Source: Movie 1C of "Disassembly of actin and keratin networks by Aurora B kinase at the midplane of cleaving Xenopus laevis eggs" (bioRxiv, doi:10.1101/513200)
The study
The authors use undiluted, actin-intact cytoplasmic extract from Xenopus laevis eggs, squashed about 20 µm thick between coated coverslips, to study how the cytoplasm is organised before cytokinesis. Calcium is added to trigger interphase, and microtubule asters grow from beads coated with anti-AURKA antibody.

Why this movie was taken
It is the control reaction (no inhibitor), and a zoomed-in view of a larger field. Green: F-actin (Lifeact-GFP). The second colour should be the chromosomal passenger complex (CPC, which contains Aurora B kinase), labelled with fluorescent anti-INCENP antibody; the caption calls it red but it looks cyan in this file, so the colour assignment is slightly unsure. Microtubules do not appear to be shown. Single panel, wide-field fluorescence, 20x objective, 18-20 °C. No clock is printed; such reactions were typically filmed for about 1 h, starting soon after warming. The file has about 27 distinct images, many repeated. Scale bar 100 µm.

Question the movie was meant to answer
How are F-actin and the CPC distributed in the extract over time, and is there any spatial relationship between them?

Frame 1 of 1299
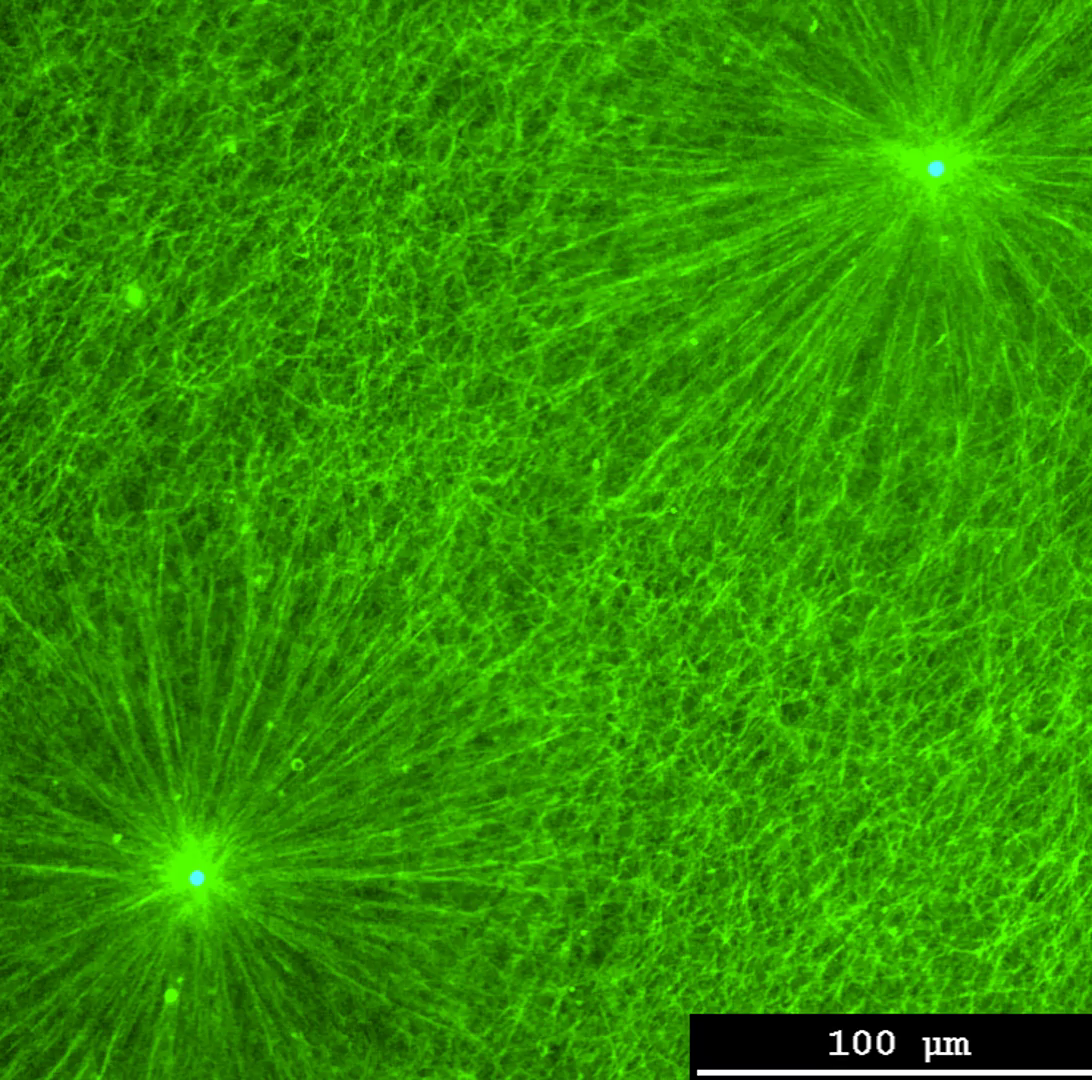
This is undiluted Xenopus egg cytoplasm, a cell-free system that retains its own actin, tubulin, motors and regulatory kinases. Calcium mimics fertilisation and releases the extract into interphase. Anti-AURKA beads then act as artificial centrosomes, nucleating microtubule asters that grow toward one another. In related extract work and in cleaving eggs, the CPC is recruited to the antiparallel microtubules where neighbouring asters meet, marking the future cleavage plane [PMC7759381]. This untreated reaction asks whether F-actin organisation changes where the CPC gathers.

At the start, F-actin already fills the whole cytoplasm in two arrangements. Around each of the two beads, Lifeact marks a dense cap of filaments and straight bundles radiating roughly 80–100 µm, whereas the cytoplasm between them holds a tangled, isotropic meshwork. The radial bundles probably follow aster microtubules: in the companion tubulin view of this field, microtubules reach about 100 µm from each bead at this moment. The beads lie about 260 µm apart, so the asters have not yet met, although the actin meshwork runs unbroken across the space between them.

The presumed CPC signal appears only at the beads, where it could be antibody bound to the bead or bead fluorescence rather than CPC recruitment. Background in this channel is cut to black here, so faint CPC could be hidden, but with the asters still apart a midzone is not expected.

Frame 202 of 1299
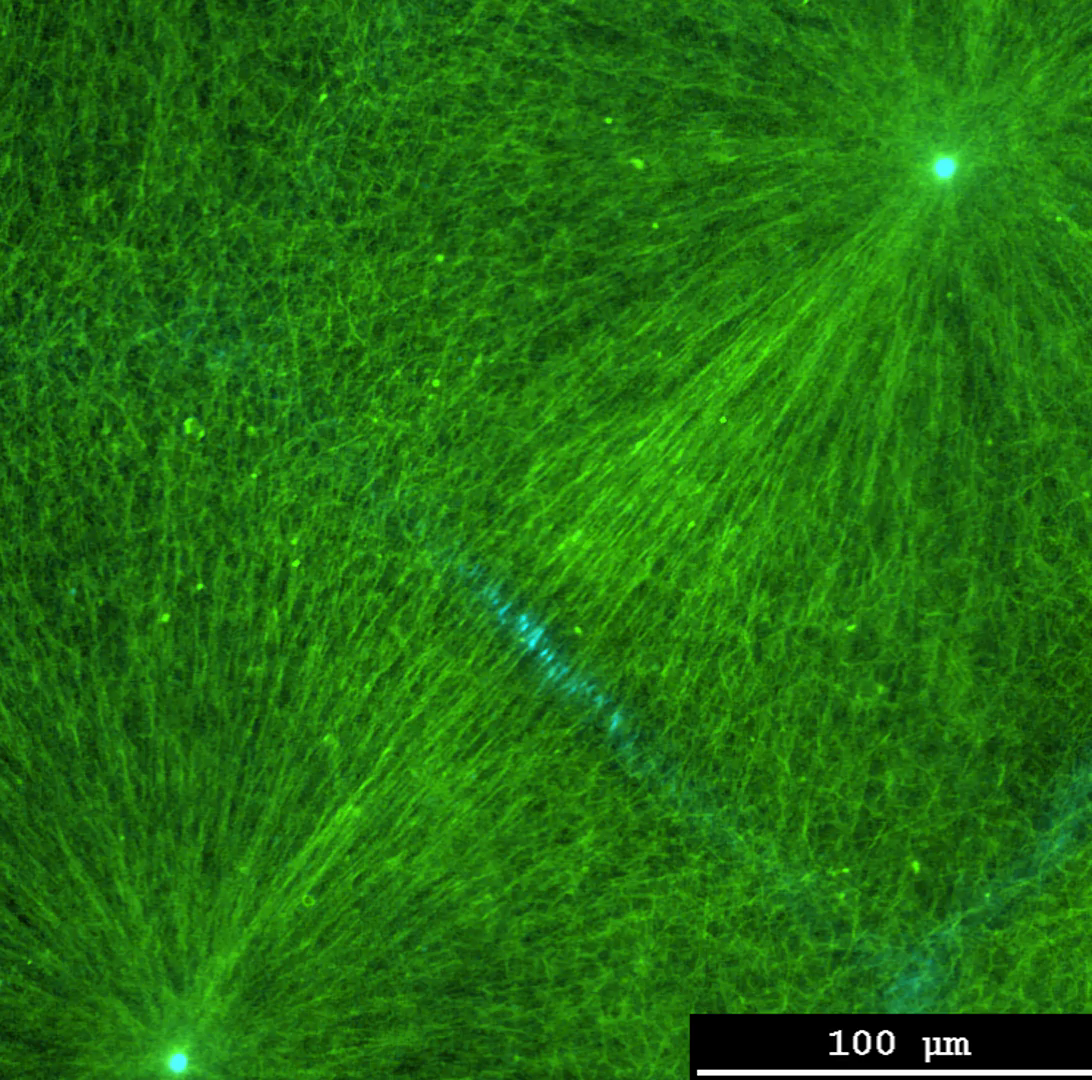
The two asters have met, and the CPC is now being recruited along the boundary between them. Faint speckled streaks midway between the beads brighten into a band perpendicular to the line joining them, strongest on that line and fading outward. The streaks run along the bead-to-bead axis, as expected if CPC coats antiparallel microtubule bundles where the asters overlap. This position supports the second signal being CPC. A second, more diffuse band converges on the first, and still fainter haze marks two further boundaries, probably with asters outside the view.

F-actin responds after CPC arrives. The first CPC streaks cross an unbroken meshwork; only at the end of this interval does Lifeact fall, by about a third, in a strip roughly 20 µm wide along the brightest CPC. The dip is local, so the overall dimming, which may be bleaching or rescaling, cannot explain it. Actin bundles have lengthened and now point toward the band from both sides, while the caps dim with the rest of the network but stay denser than their surroundings.

The beads have separated from about 260 to 300 µm, mostly through movement of one. A ring-shaped actin-rich particle follows it more slowly. Surrounding cytoplasm may be moving too, as dynein and actomyosin are known to drive in this extract [PMC7759381], though one particle could also move on its own.

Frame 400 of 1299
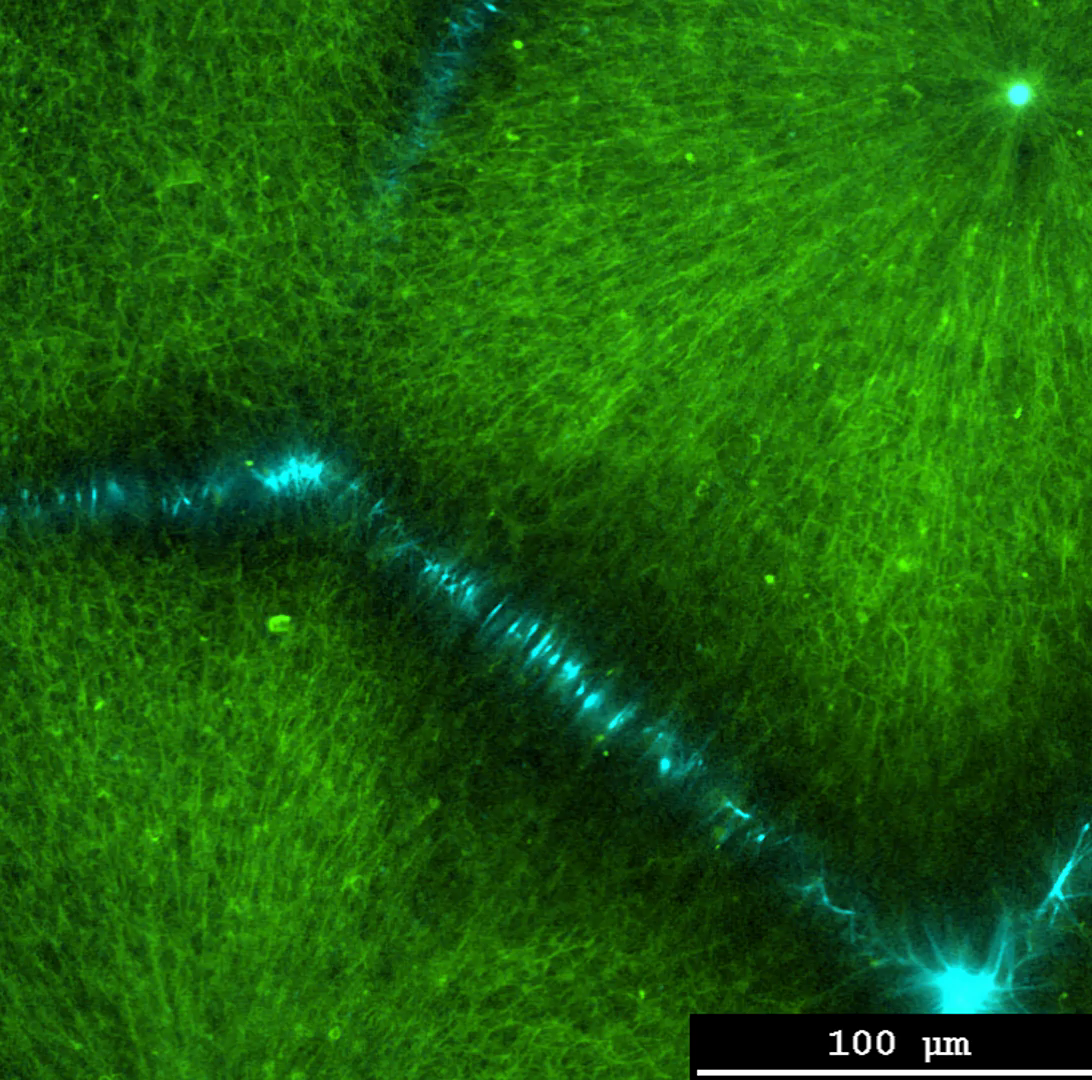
The cytoplasm is now clearing F-actin around the CPC boundaries, splitting the continuous meshwork into separate actin-rich domains. Along the first boundary, Lifeact loss deepens beside the brightest CPC, on the bead-to-bead axis, then spreads along the boundary until it reaches half depth about 50 µm to each side. Actin persists within the asters, so bleaching cannot explain the gap.

Actin also clears along the band that joined the first one. At the left boundary the sequence repeats: CPC haze sharpens before actin thins there. At the upper boundary, CPC that was barely detectable has now become a clear line of streaks, with little clearing yet. This order fits CPC acting upstream, but does not prove it. Because the gap is much wider than the CPC band, local disassembly, perhaps through Aurora B signalling, may combine with contraction pulling actin away. The bead still in view retreats about 26 µm from the boundary, which supports outward movement; the other has left the view.

Around that bead, F-actin reverses its pattern, from a cap denser than its surroundings to a halo that is sparser, so actin is also reorganising at the aster centre, far from any CPC band. CPC streaks coarsen into fewer, brighter bundles, while the boundary junction condenses into a star, probably through microtubule bundling. Actin bundles facing the gap lose their clear radial alignment.

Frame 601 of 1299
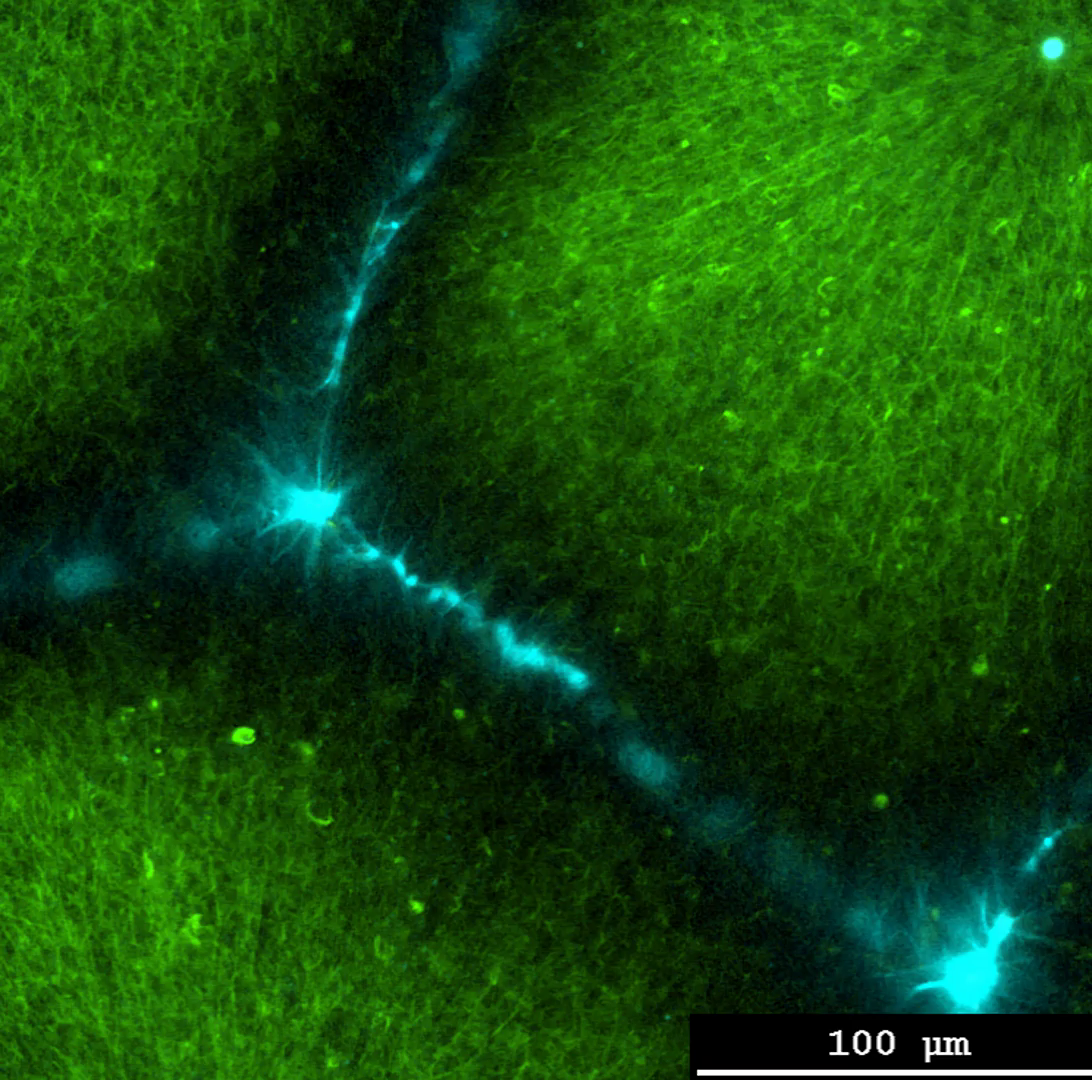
The CPC-marked boundaries have joined, and F-actin clearing now divides this cytoplasm into three actin-rich domains. At the upper boundary, CPC streaks extend toward the existing junction and connect with it, while actin thins beside them and then clears over roughly 60 µm. This further repeat strengthens the link between CPC and actin loss, though the inhibitor reactions are needed to test causation.

At the new junction, CPC condenses into a star with radiating fibres, like the earlier one. Between junctions, transverse streaks merge into beaded cables running along the boundary, probably as neighbouring microtubule bundles clump laterally. Other stretches blur into soft blobs, through CPC dispersal or bundles leaving focus.

The visible bead retreats another 14 µm or so and keeps its actin-poor halo. The ring-shaped particle moves almost 30 µm, whereas the adjacent junction shifts only about 8 µm the same way and the actin mesh beside the particle roughly 10 µm. The particle therefore probably moves through the network, perhaps by transport toward the aster centre, and exaggerates how far the domain retreats. Actin gaps still probably reflect both disassembly and outward movement.

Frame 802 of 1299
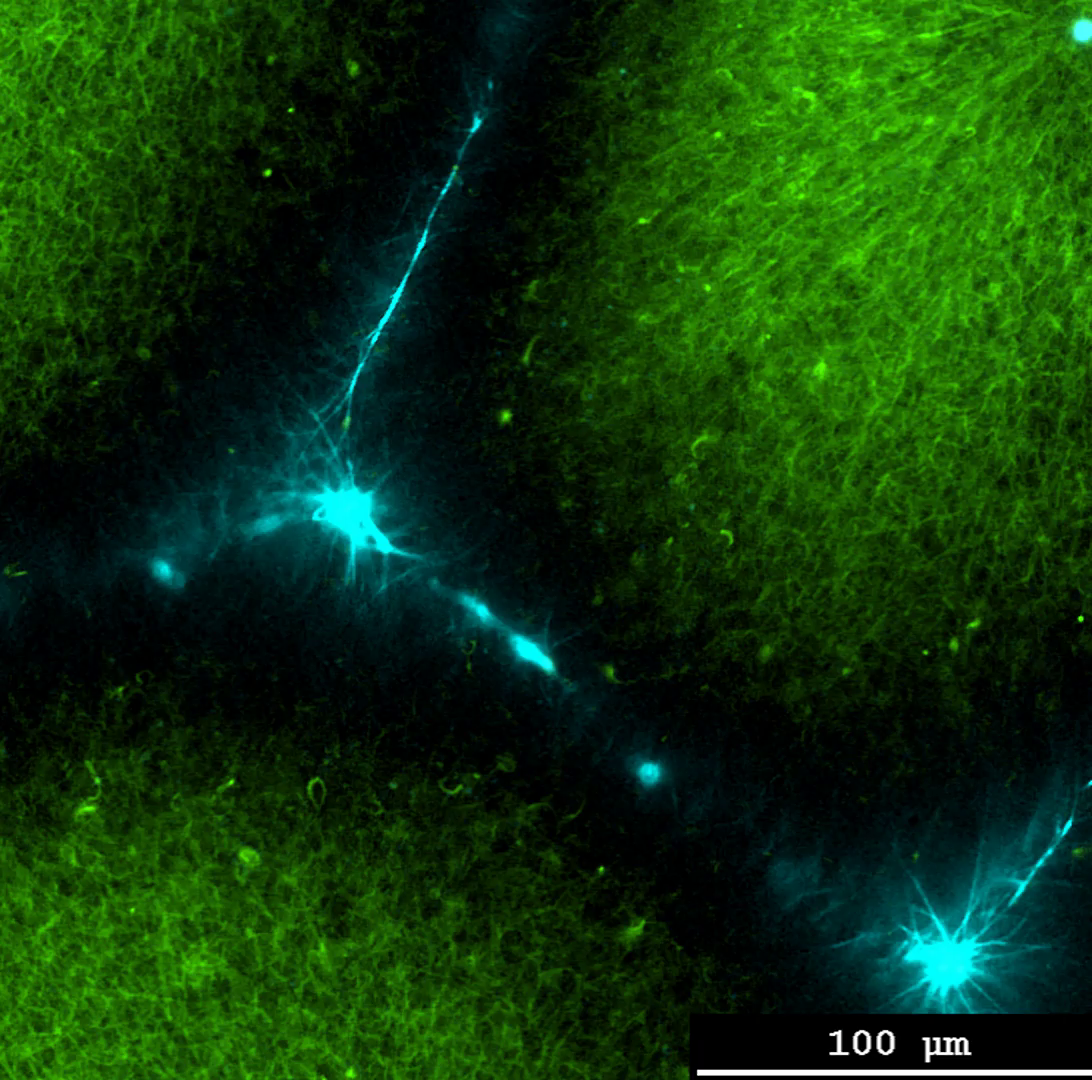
The cytoplasm is widening its F-actin gaps while the CPC-marked bundles gather into fewer structures. At the upper boundary, loose CPC streaks zip into one taut cable about 80 µm long, probably by lateral microtubule bundling. Between the two junction stars, the beaded cable breaks up: its near end becomes a thick arm that shortens into the star, other pieces thicken, and a soft blob condenses into a compact spot. The stars move about 15 µm closer, so motors or crosslinkers may be drawing bundles toward the junctions, although advection could contribute.

CPC does not have to be continuous for actin to stay low: Lifeact remains weak beside bare stretches. What remains there is mainly scattered short, curved rods, some with a bright head. They look like the actin comet tails this extract is known to make, rather than stranded bundles, so the cleared zone probably still polymerises some actin.

The actin edge facing the upper cable retreats roughly 25 µm, whereas its bead moves about 9 µm and the mesh inside the domain only about 5 µm. Translation of the whole domain is therefore insufficient; filaments must be lost at the edge. The lower domain's mesh also moves only about 5 µm while its ring-shaped particle travels 30 µm, so the particle is not a passive marker of the network. The lower domain is now more isotropic, while the bead-containing domain keeps its radial bundles.

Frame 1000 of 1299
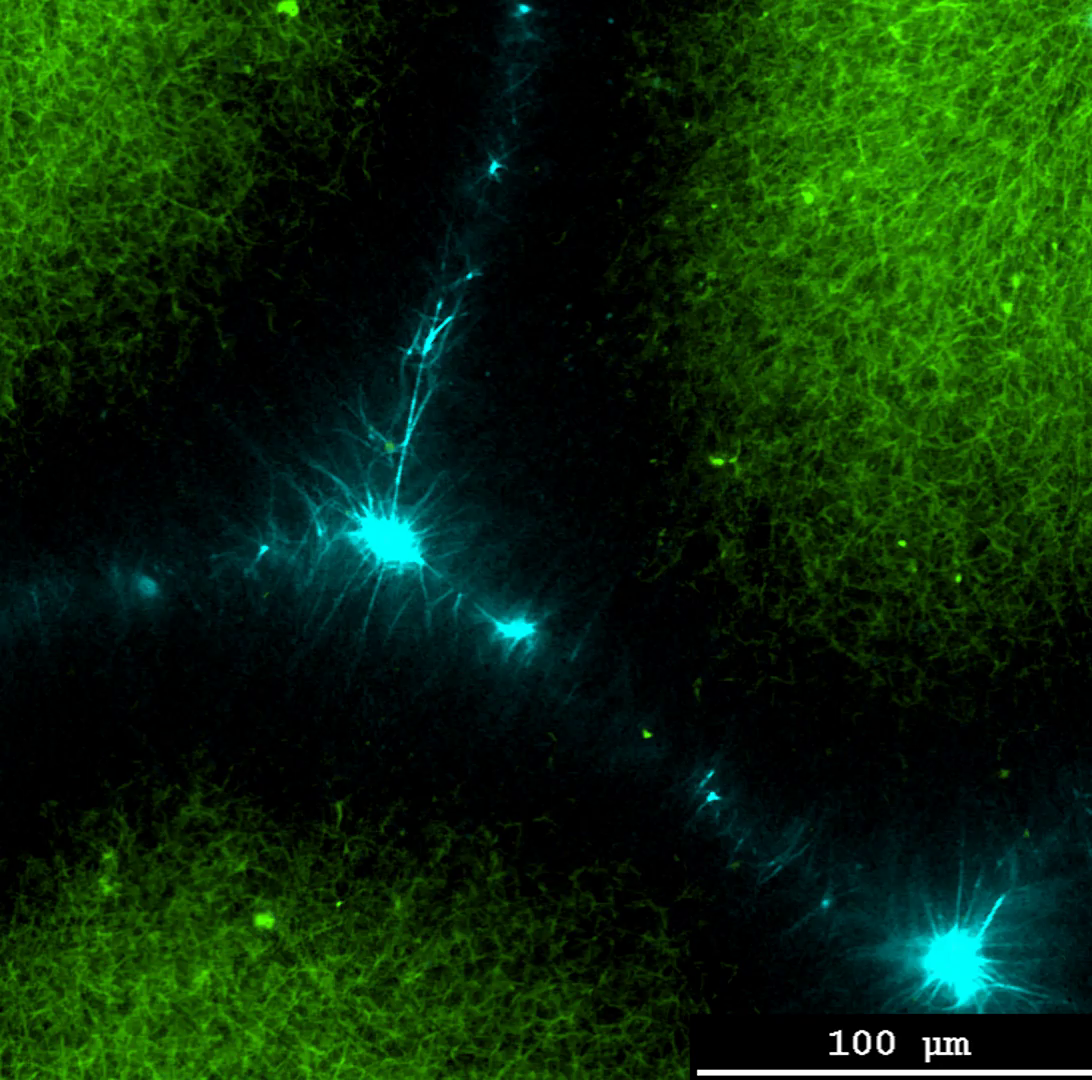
The CPC-coated bundles are now shortening and breaking into compact foci, so the long upper cable was only a transient state. Its outer end separates and condenses into a small star, while the remainder bends and frays into several strands, leaving about 60 µm reaching the main star. Between the main stars, two thickened segments merge into one focus with fine radiating fibres, and an arm of the lower star shortens toward it. This repetition at several sizes suggests that motors and crosslinkers pull microtubule bundles into aster-like clusters, although microtubules are not shown. The main stars draw about another 10 µm closer.

F-actin loss continues as CPC becomes patchier. The actin edge facing the frayed cable retreats roughly 25 µm although the mesh behind it moves only about 5 µm, and the lower edge retreats about 15 µm against 6 µm of mesh movement. The upper-left edge barely moves even though its mesh flows about 8 µm toward the gap. All three domains therefore lose filaments at their margins, where arriving actin disappears instead of filling the gap. Comet-like rods become sparser in the gap but do not vanish, so some actin assembly probably persists there. As its bead leaves view, the right-hand domain loses much of its radial alignment and becomes a branched-looking mesh.

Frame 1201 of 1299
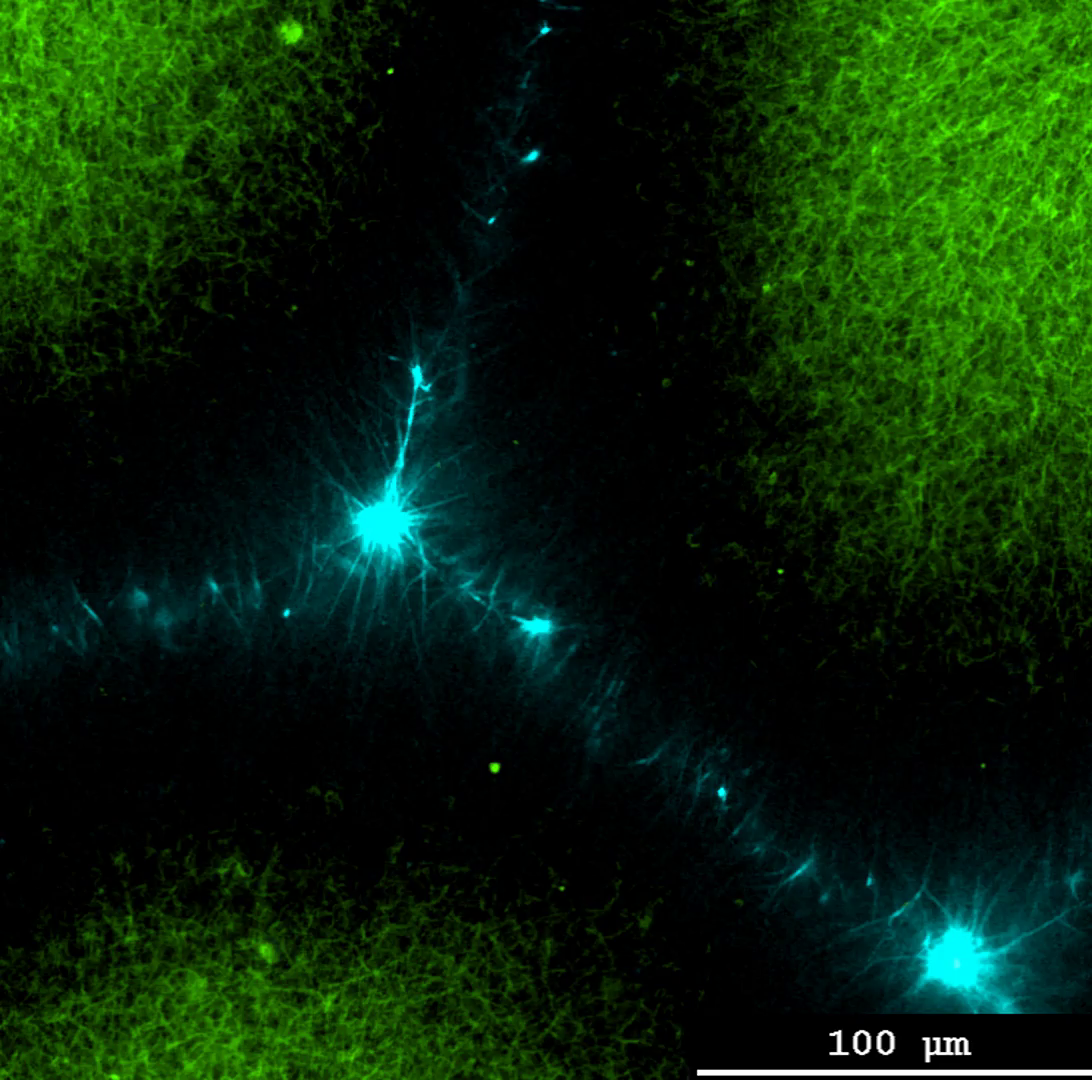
The cytoplasm is replenishing CPC along its sparse boundaries even as older bundles condense. Fresh short streaks, lying mostly across the boundary, repopulate the left arm and the stretch between the main stars. Continued aster microtubule growth probably builds new antiparallel overlaps there, though bundles entering focus could contribute. The frayed upper cable zips together and shortens from about 60 to 40 µm, with a compact focus at its tip. However, the main stars no longer converge, and the focus between them moves about 7 µm away from the upper star instead of merging with it. Bundle contraction therefore looks local, not a steady collapse of the boundary.

F-actin keeps receding on two sides, by roughly 15–20 µm on the right and 15 µm below, while the mesh in those domains moves only about 4 and 6 µm. The upper-left edge instead holds its position although its mesh, and a bright particle embedded in it, move about 5–7 µm toward the gap. A standing edge with actin flowing into it again favours disassembly at the margin. The lower domain's particle moves about 8 µm away with its mesh, so translation adds a smaller share to the retreat there.

